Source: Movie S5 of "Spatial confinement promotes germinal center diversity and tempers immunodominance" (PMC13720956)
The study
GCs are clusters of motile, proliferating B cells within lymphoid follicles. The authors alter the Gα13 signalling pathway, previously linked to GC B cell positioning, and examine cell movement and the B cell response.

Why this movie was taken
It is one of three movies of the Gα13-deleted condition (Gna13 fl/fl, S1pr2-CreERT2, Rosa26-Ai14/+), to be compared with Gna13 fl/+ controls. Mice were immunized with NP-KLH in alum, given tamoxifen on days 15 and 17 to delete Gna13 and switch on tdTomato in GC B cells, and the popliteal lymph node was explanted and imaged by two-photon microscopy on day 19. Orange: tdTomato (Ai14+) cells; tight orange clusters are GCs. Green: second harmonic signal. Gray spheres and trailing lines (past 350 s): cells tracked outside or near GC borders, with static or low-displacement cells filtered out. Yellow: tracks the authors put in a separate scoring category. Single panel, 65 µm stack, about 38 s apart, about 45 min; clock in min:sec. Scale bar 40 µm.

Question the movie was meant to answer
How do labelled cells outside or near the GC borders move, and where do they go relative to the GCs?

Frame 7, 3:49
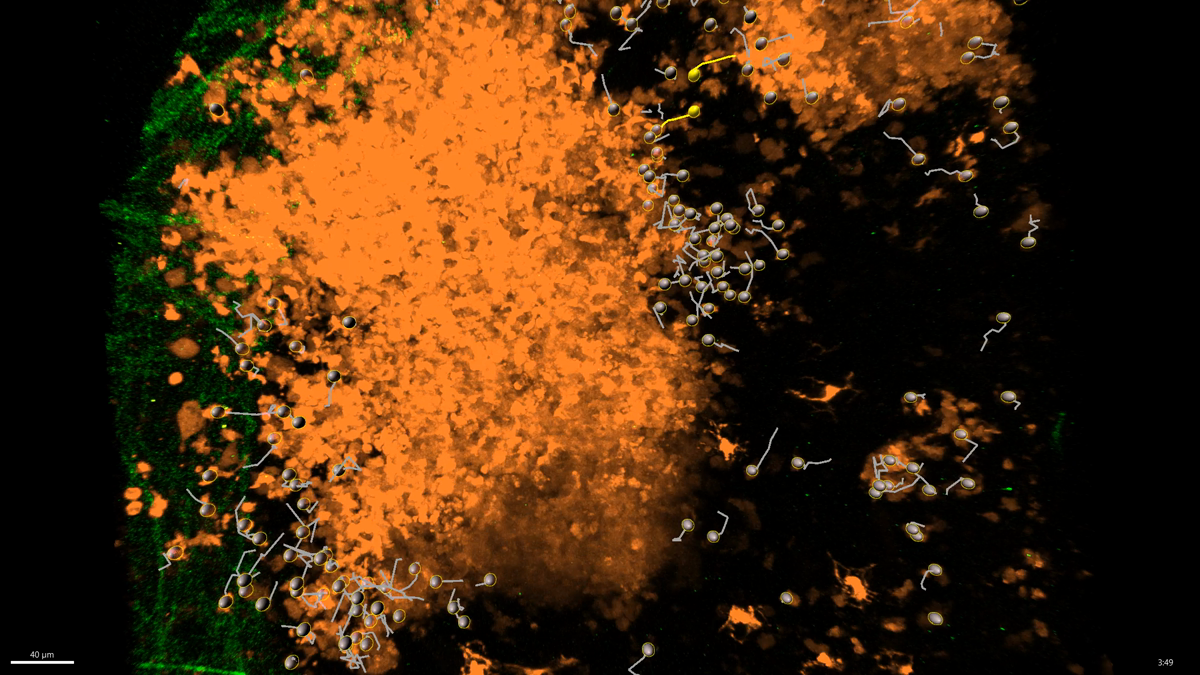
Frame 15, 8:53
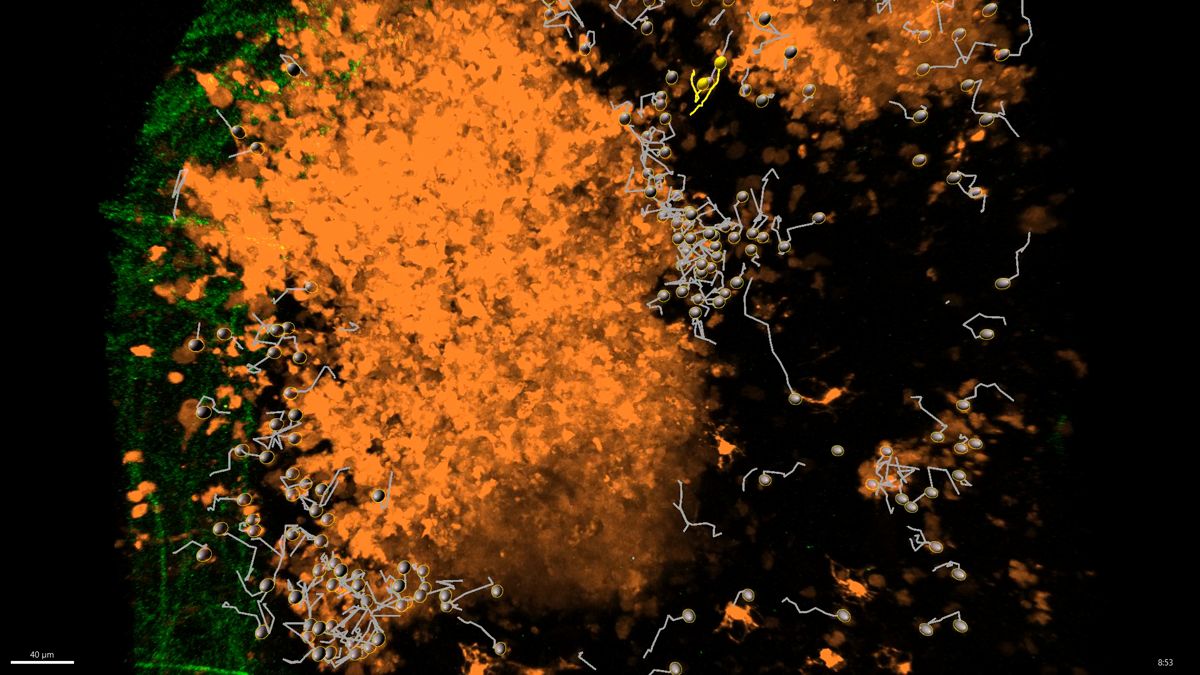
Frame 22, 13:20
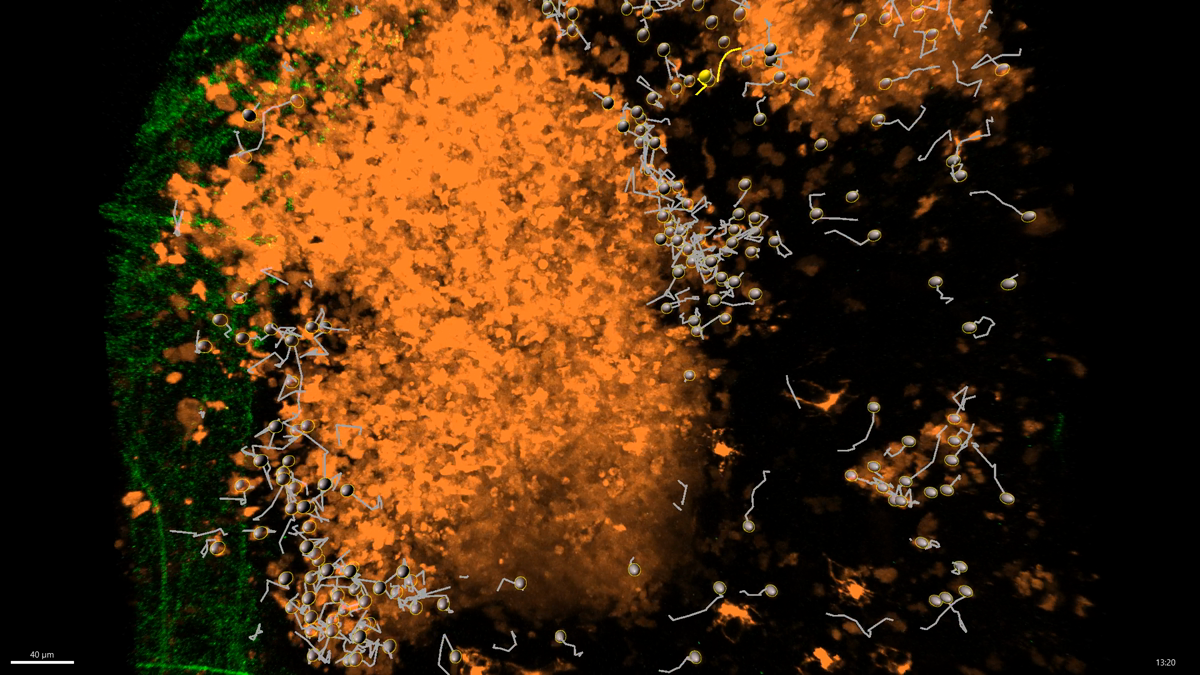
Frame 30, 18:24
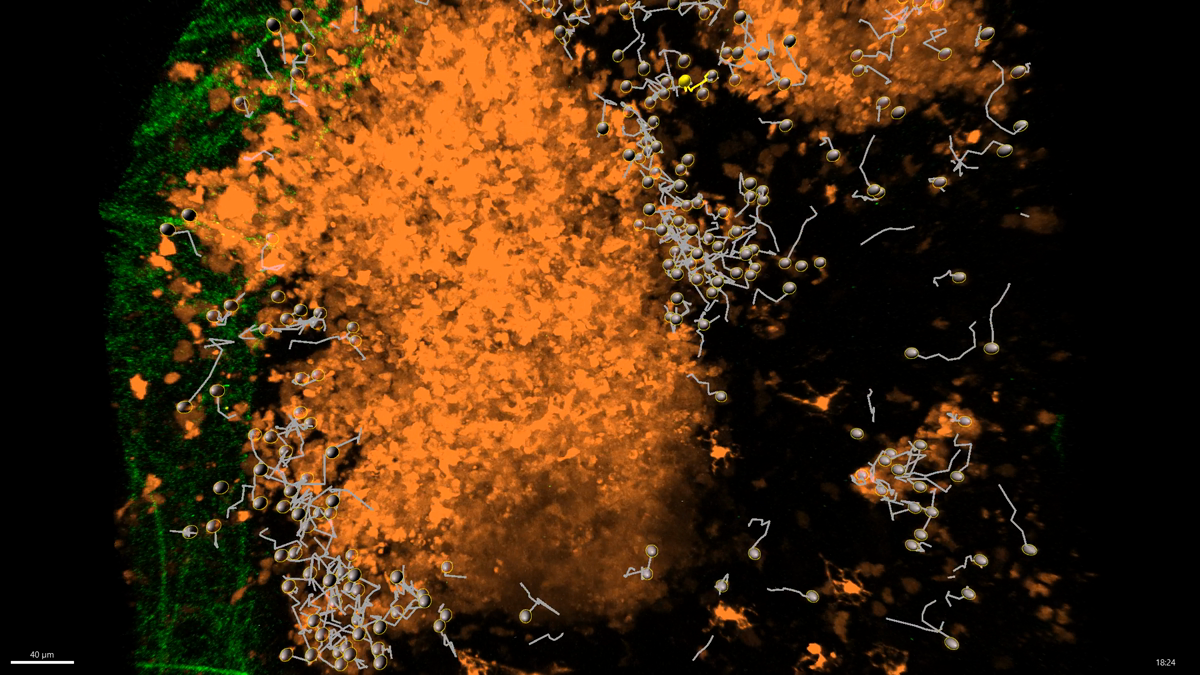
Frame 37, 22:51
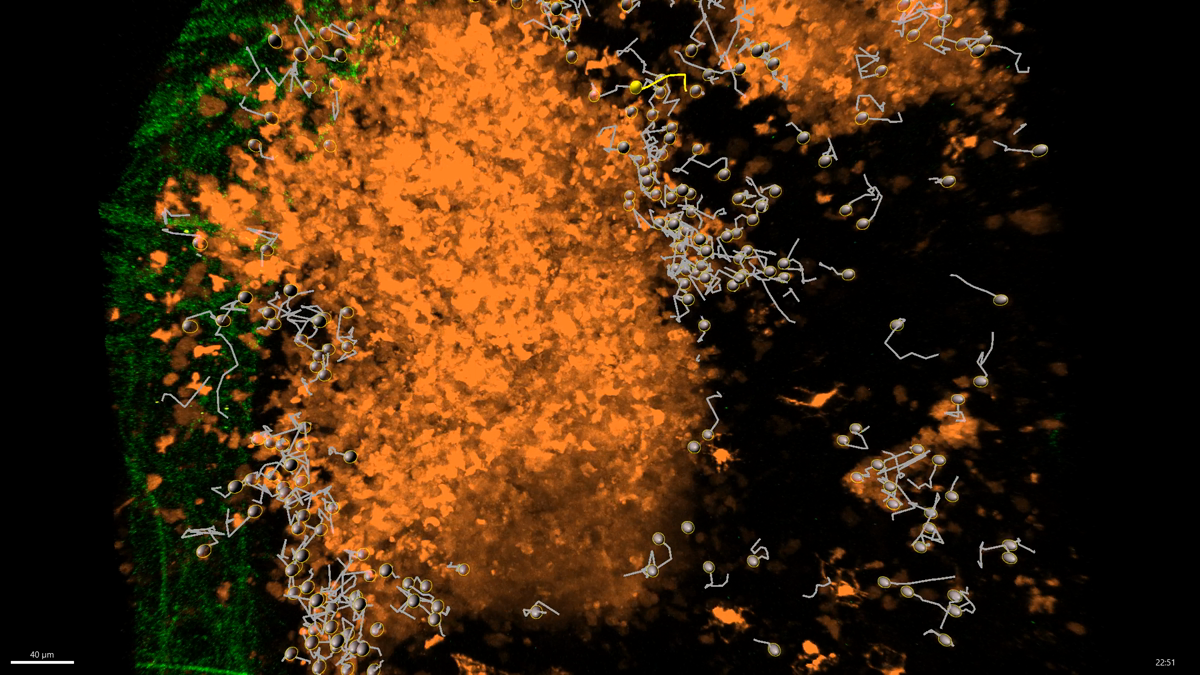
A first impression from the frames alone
Two scored GC-to-GC crossings depend on one identity assignment; a swap would turn exchange into a bounce. Seen: the two scored cells approach from facing borders, appear to coincide near mid-gap around frames 11-13, then separate. One goes to the second GC's margin. The other lingers for many minutes and then runs to the large GC. Inference: if the tracks swapped at the encounter, each cell turned back to its own GC and neither transferred. The third scored cell has not arrived by the last frame, so the scored tracks in this movie contain no completed crossing that is independent of this encounter. The close pass was noted before, but not that it could reverse the conclusion.

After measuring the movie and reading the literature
Two meeting cells may have been mislabelled
Two of the three cells scored in this movie as moving between germinal centers touch in projection for one frame; their motion modestly favours the authors' labels, but a mix-up between them, or with a third cell beside them, cannot be excluded.

The question is whether two GC B cells in a Gα13-deleted lymph node exchanged germinal centers, or met, were mislabelled and went home. The decisive test, blind re-tracking in raw z-planes, cannot be run: the movie is a projection with opaque spheres.

The meeting is real and involves 2 of 3 scored cells, in one event. Cell A leaves the second GC's margin, cell B the large GC's. They close from 18.8 um at frame 9 to 5.2 um at frame 11, and are 13.0 um apart at frame 12. Contact lasts one frame, not three. B reaches the second GC's edge by frame 19; A lingers and ends 6-9 um outside the large GC's dense edge at frame 39. The third scored cell is still 20-24 um short when the movie stops. So both completed scored tracks here pass through this encounter, as the first reader said.

A swap fits worse, but modestly. Keeping the labels costs 266 against 426 px2, then 129 against 380. At the measured step size the swap ratios are 0.07-0.12 and 0.01-0.03. Against this, faster cells (12 px per step) raise the combined chance of a swap to about one third, and centre errors of 2-3 px weaken the first link badly. A's step into the contact is long and then reverses. Rim brightness does not separate the cells. I infer about 15% for an A-B swap.

Depth was the proposed refuter. B's sphere is nearer the viewer, but the size of the offset is not bounded above. The refuter is neither met nor excluded.

The first reader missed a third cell. A gray-tracked cell from the second GC's edge is at the spot in frames 10-17, after a displayed jump of about 31 px. Exchanging it with B at frames 12-13 costs the same in xy (109 against 104); only its place behind the yellow sphere and the neighbouring intervals argue against it. Both labels right against all three possibilities: about 70%.

'Reverse the conclusion' is too broad. A swap would change this lymph node's count. In S4 and S6 the yellow tracks never come within 104 and 155 px of each other, and one track in each traverses a gap. Those tracks pass gray-tracked cells, and I did not test swaps there.

The passages read do not mention the encounter; figures and Supplementary Methods were not available. Switching between touching same-colour cells is a known problem. This is a caveat on one data point. True identity is untested; no mechanism was examined.

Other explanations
1) A-B swap, each cell bouncing home: about 15% (inference). For: a one-frame same-colour contact, A's long step. Against: higher link cost at both intervals.
2) B-gray swap, frames 12-13: about 15-20% (inference). For: xy cost is even (keep 109, swap 104 px2; ratio about 1.1), so on xy alone it is 50:50, and the gray track has a suspicious jump. The cell returning to GC2 would then be one from GC2's edge, cancelling B's crossing only. Against: the yellow disc lies in front of the gray one in both frames 12 and 13, and intervals 11-12, 13-14 and 14-15 favour keep.
3) A-gray swap, frames 13-16: less likely; keep 206 vs swap 337, then 29 vs 101.
4) Overlap in projection only, cells apart in depth: open.
5) Drift as cause of the meeting: unlikely; tails stay in place in frames 9-15. My registration test failed and is not relied on.

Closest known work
Nearest opened: PMC6049032 (passages), Leukocyte Tracking Database. Same: it lists contact and proximity of same-colour cells as causes of switched tracks in two-photon movies, and has experts settle such conflicts or interrupt the track. Different: general method; not inter-GC scoring. Left as new: only that 2 of 3 scored tracks in S5 pass through one such contact.
PMC13720956 (opened in passages): same tracks, reported as crossings; no discussion of the meeting in the passages read. Other support: Arhgef1-/- Confetti crossings, colour mixing, spatial BCR sequencing.
PMC11809811 (search abstract only): identity errors when tracking motile T cells.
PMC11362015 (search abstract only): Gα13 confines GC B cells; the abstract says nothing on track identity.

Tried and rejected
Registration of supposedly static patches for drift failed. First template alignment returned nothing. First silhouette fit was poor, and one supposedly isolated template sphere aligned badly; redone, with real-data residuals still high (28-37 rms, against about 7-10 for isolated spheres). Automatic gray-sphere detection missed the overlapped gray cell in frames 11-15, so its positions were read by eye. Rim brightness as identity marker: fluctuates several-fold and is contaminated, uninformative. Yellow detection in S6 gave false positives, so a check was limited to the regions of the two continuous tracks.
Correction to my first submission: it contained a PMC number (PMC12811809) that no search had returned; it is withdrawn. The confidence in the labels is also lowered after a check.

